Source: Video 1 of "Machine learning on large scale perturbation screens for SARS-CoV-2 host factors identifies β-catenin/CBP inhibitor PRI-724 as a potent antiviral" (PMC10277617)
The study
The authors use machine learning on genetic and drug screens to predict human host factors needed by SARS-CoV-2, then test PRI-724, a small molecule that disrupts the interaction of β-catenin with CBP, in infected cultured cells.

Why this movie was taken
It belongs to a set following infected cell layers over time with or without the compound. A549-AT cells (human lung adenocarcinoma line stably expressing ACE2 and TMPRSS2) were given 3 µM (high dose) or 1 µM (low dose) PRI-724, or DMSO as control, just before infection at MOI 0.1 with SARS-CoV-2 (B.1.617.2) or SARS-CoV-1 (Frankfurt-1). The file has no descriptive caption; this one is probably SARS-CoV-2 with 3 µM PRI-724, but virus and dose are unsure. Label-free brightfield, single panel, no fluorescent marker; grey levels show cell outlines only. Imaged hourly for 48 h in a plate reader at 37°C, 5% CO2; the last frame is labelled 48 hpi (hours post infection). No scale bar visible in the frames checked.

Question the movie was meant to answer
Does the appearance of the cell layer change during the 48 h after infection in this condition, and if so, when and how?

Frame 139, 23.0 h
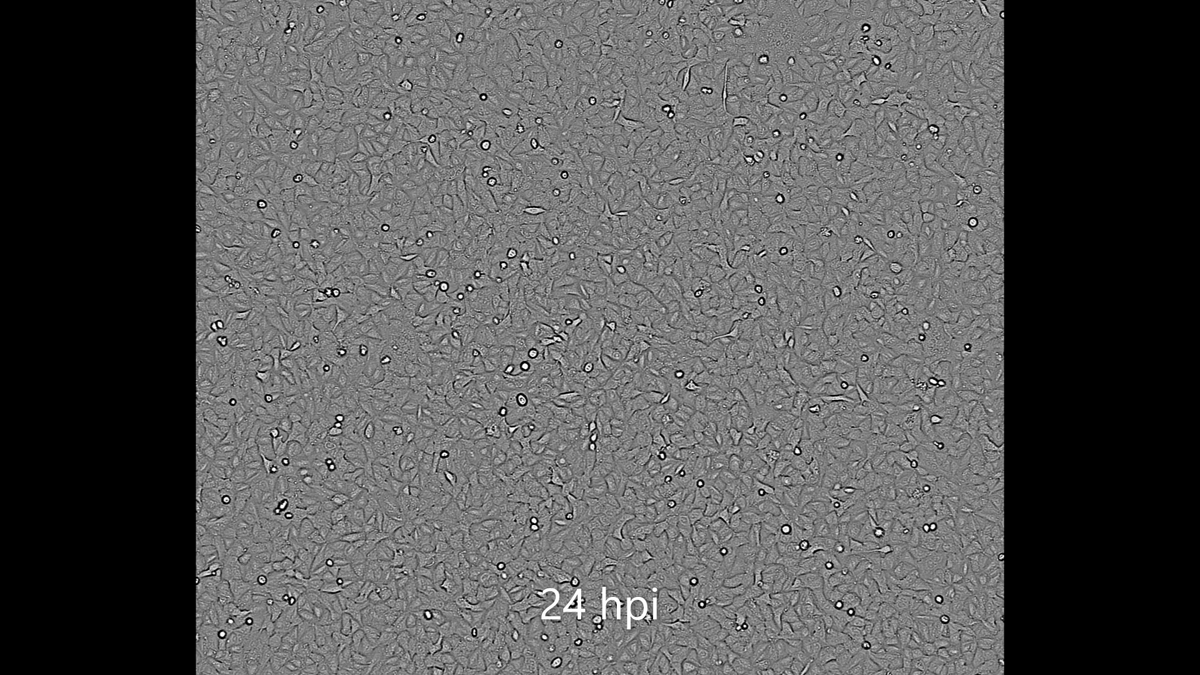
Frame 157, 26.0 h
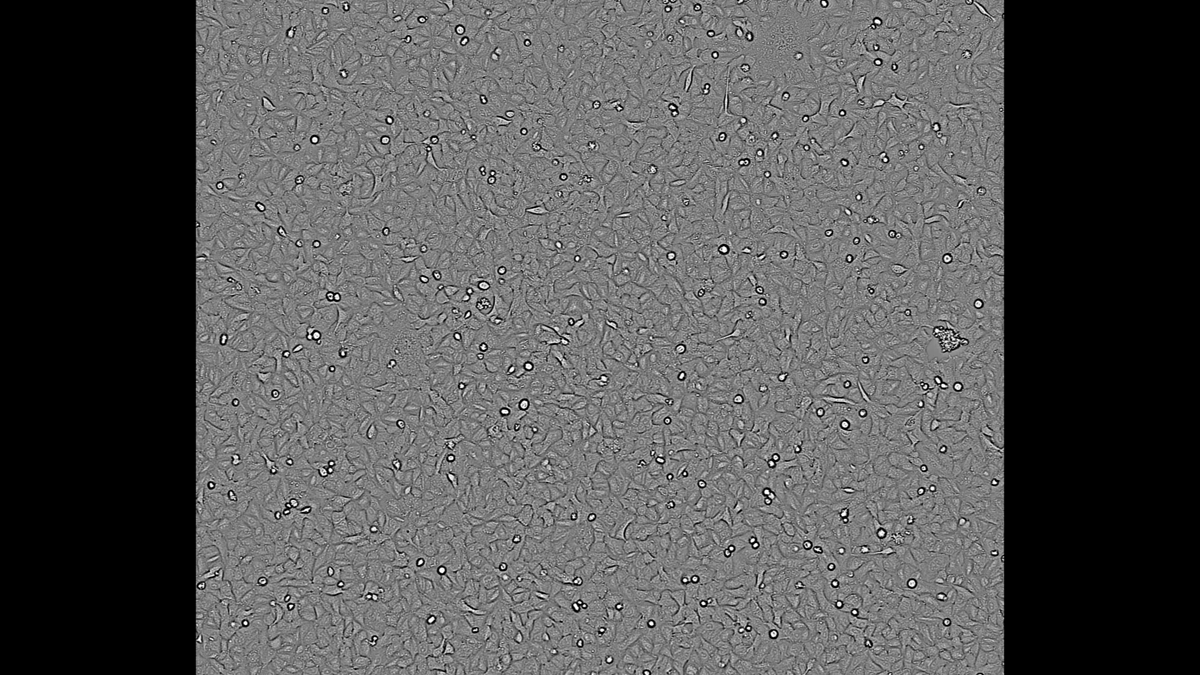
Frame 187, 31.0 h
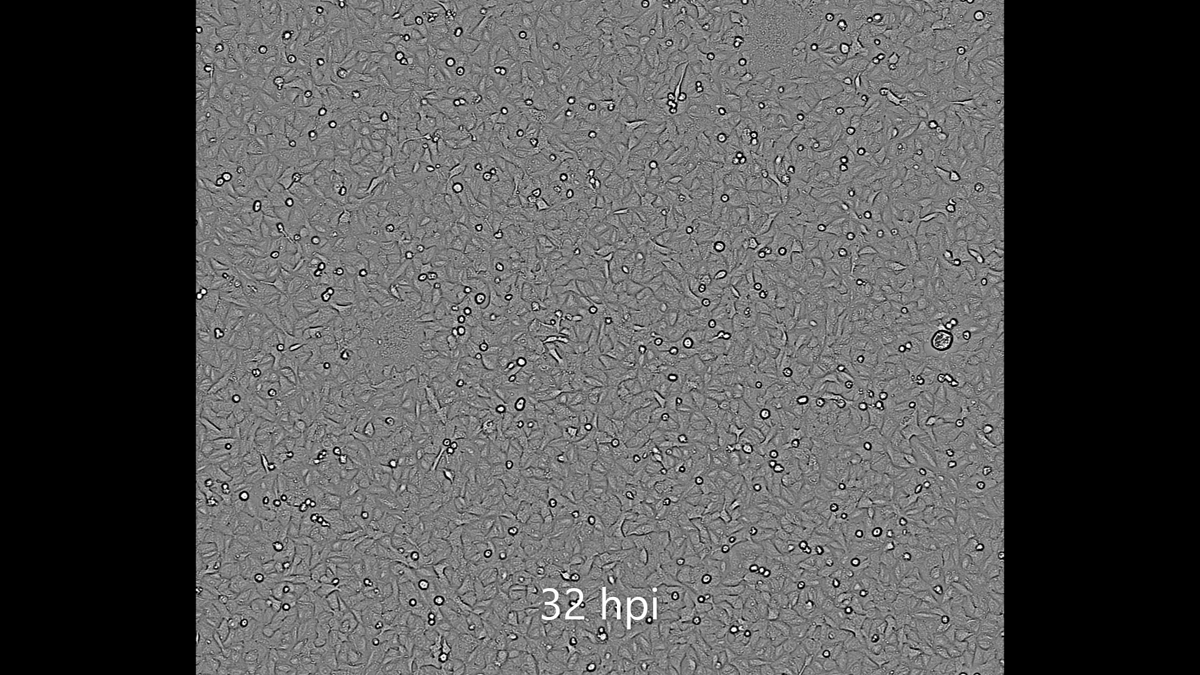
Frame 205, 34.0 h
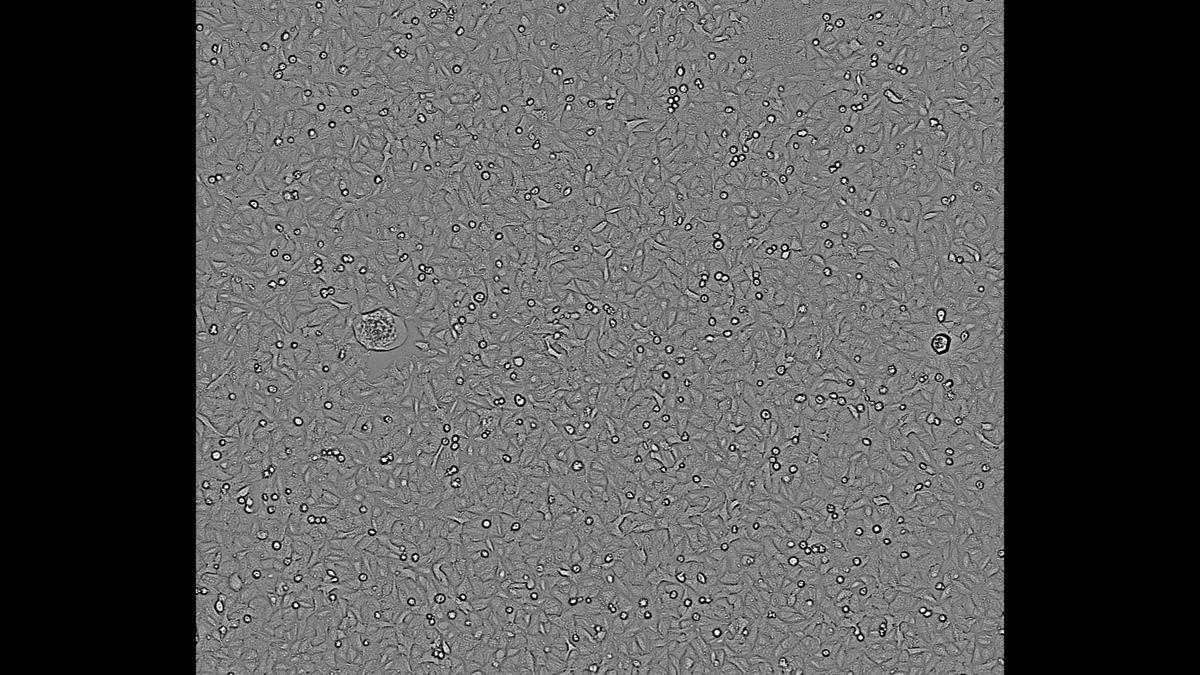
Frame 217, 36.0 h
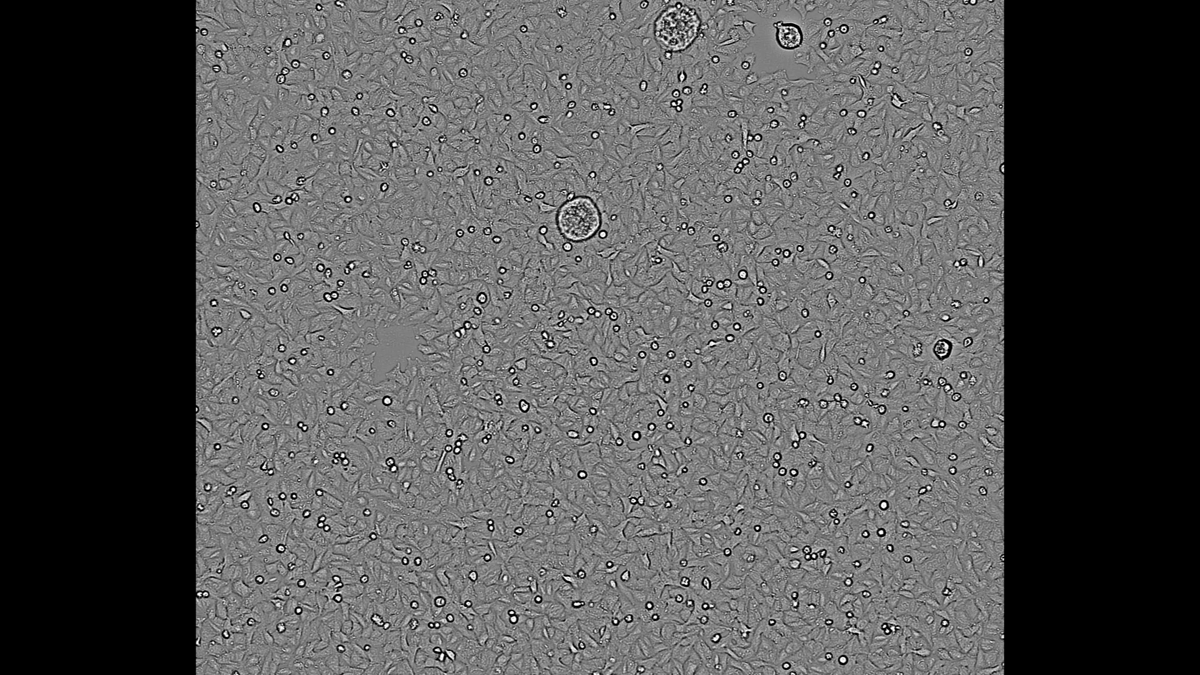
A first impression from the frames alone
Fusion comes as one cohort of foci, and the exposed neighbours show no obvious second round. Seen in frames: three borderless patches become visible at about 20-23 h and collapse at 25-35 h. Cells ringing the left and upper gaps stay mostly individual and attached to 48 h, and no new flat syncytium clearly arises in place in this field after the last collapse. Established: coronaviruses make progeny within several hours, and neighbours of a syncytium are exposed to spike and virus, so another round would be expected by 48 h in fully permissive cells. Inference: the foci may be self-limiting, because collapse removes the infected unit, or the neighbours may be refractory through PRI-724, an interferon response or low receptor levels. A block on spread after an initial permissive round differs from a block on entry.

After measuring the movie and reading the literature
A few fusion patches remain under incomplete drug block
In one film of lung cells probably given the higher drug dose, three patches of apparently fused cells form and peel off and no new patch of that size is seen by 48 hours, but small unclear late events and the drug's published partial effect leave a true lack of a second round unproven.

First, what could not be tested: these movies carry no label, show one field per condition and stop at 48 h. Whether the patches are infected syncytia, and whether rim cells resist infection, is untested.

In Video 1 three patches of fused-looking cells form. The left one is a borderless granular area by about 14-18 h and retracts at 33-34 h; the right one retracts by 26 h and the top one by 35 h. Bare area rises from nothing to about 1,250-1,400 pixels at the left and top, then shrinks, with a renewed rise at the top by 48 h. The first reader saw the main events, although foci start earlier and less together than 'one cohort' suggests, and three is too few for that claim.

After 35 h, 0 new patches of comparable size were seen. Against a clean 'no second round' stand four small events: a granular patch at upper right from 34 h with a hole beside it from 45 h, a neighbouring cell that swells and retracts at 43-48 h, a ball at 42 h that probably drifted in, and a small hole at 48 h. Rims around the gaps are smoother than the field, which also does not favour unfused rims, though gap-edge blur could cause it.

By match with Fig. 2 (inference), Videos 1-3 are SARS-CoV-2 at 3 µM, 1 µM and DMSO, and 4-6 SARS-CoV-1. None of the 5 other movies repeats the trio: 1 shows no foci and 4 show far more damage. The first reader's refutation, an isolated cohort in DMSO, was not met. But in Video 2 islands of individual cells also persist beside gaps at 48 h, so unfused rims are not peculiar to the high dose.

The ordinary account suffices. The paper reports that 3 µM leaves some N-positive cells (about 15-fold fewer) and detectable virus (about 17.5-fold lower titre). Few founders and low output give few foci. Since a focus needed roughly 14-24 h to show, infection passed on around collapse would appear at about 40-59 h, mostly after the recording (inference). Earlier exposure would weaken this argument. Resistant neighbours remain possible without positive evidence.

One point is useful. The paper states that syncytium formation 'was not present' at high dose. If Video 1 is that well, its own movie shows three patches, too small to move the confluence curve. Extruded syncytia and limited spread are known from bronchial epithelia (PMC9651868). I rate the finding partly real, its interpretation unsupported, and its interest low.

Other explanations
1. Refractory neighbours or self-limiting foci (late drug action, interferon, low ACE2), the first reader's reading: about 10%. For: rims mostly individual by eye to 48 h. Against: rim texture is smoother than the field; possible late fusion at upper right; Video 2 also keeps many individual cells beside gaps to 48 h, so this is not special to the high dose; three foci in one field.
2. A second round is present but small and missed in brightfield: about 15%. For: the granular patch near (955,165) resembles the left focus at 14-18 h; smoother rims. Against: no nuclear label; the patch does not grow clearly in 14 h.
3. Non-viral cause (seeding gaps, toxicity, artefact): about 5%. Against: a granular borderless patch precedes each gap, and Video 4 (same dose, other virus by Fig. 2 match) shows none, though it is one well. Repeated frames are only the 6-fold hold per hour.

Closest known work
Nearest opened: PMC10277617 (source). Same system; reports a dose-dependent, incomplete block of SARS-CoV-2 at 3 µM; differs by stating no syncytia at that dose. Left as new: only that a few patches appear in the movie that is probably that well.
PMC9651868 (opened by keyword): in SARS-CoV-2-infected bronchial epithelia syncytia are extruded and released and contribute infectivity, and limited spread correlates with fast type III interferon. Same: extruded syncytia and limited spread. Differs: primary tissue over days, no PRI-724, interferon measured.
PMC11820142 (abstract only): IL-1β blocks SARS-CoV-2-induced fusion to restrict transmission; a precedent for resistant neighbours, other trigger.
PMC8384103 (listing only): time-lapse of syncytium death in spike/ACE2 cell fusion.
One literature search, so the novelty check is thin.

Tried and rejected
A smooth-texture threshold counts bare gaps, not flat syncytia: it gave 0 in Video 1 before collapse although patches are visible by eye, so its zeros do not prove absence of fusion; it did find gaps in Videos 2, 3, 5, 6. One texture run returned no output and was replaced by a check. Rim texture failed to discriminate: Video 2 rims gave medians 14.1-14.7 against 14.4-16.3 in the field, much like Video 1. The hourly lower-left series of Video 2 and 48 h enlargements of Videos 2 and 4 could not be displayed (picture limit), so new foci in Video 2 were not counted by hand and the late granular patches of Video 1 were not compared at full zoom with Video 4. Large spheres that change place between hours at 35-46 h were treated as drifting, not as local foci; this was not tracked.

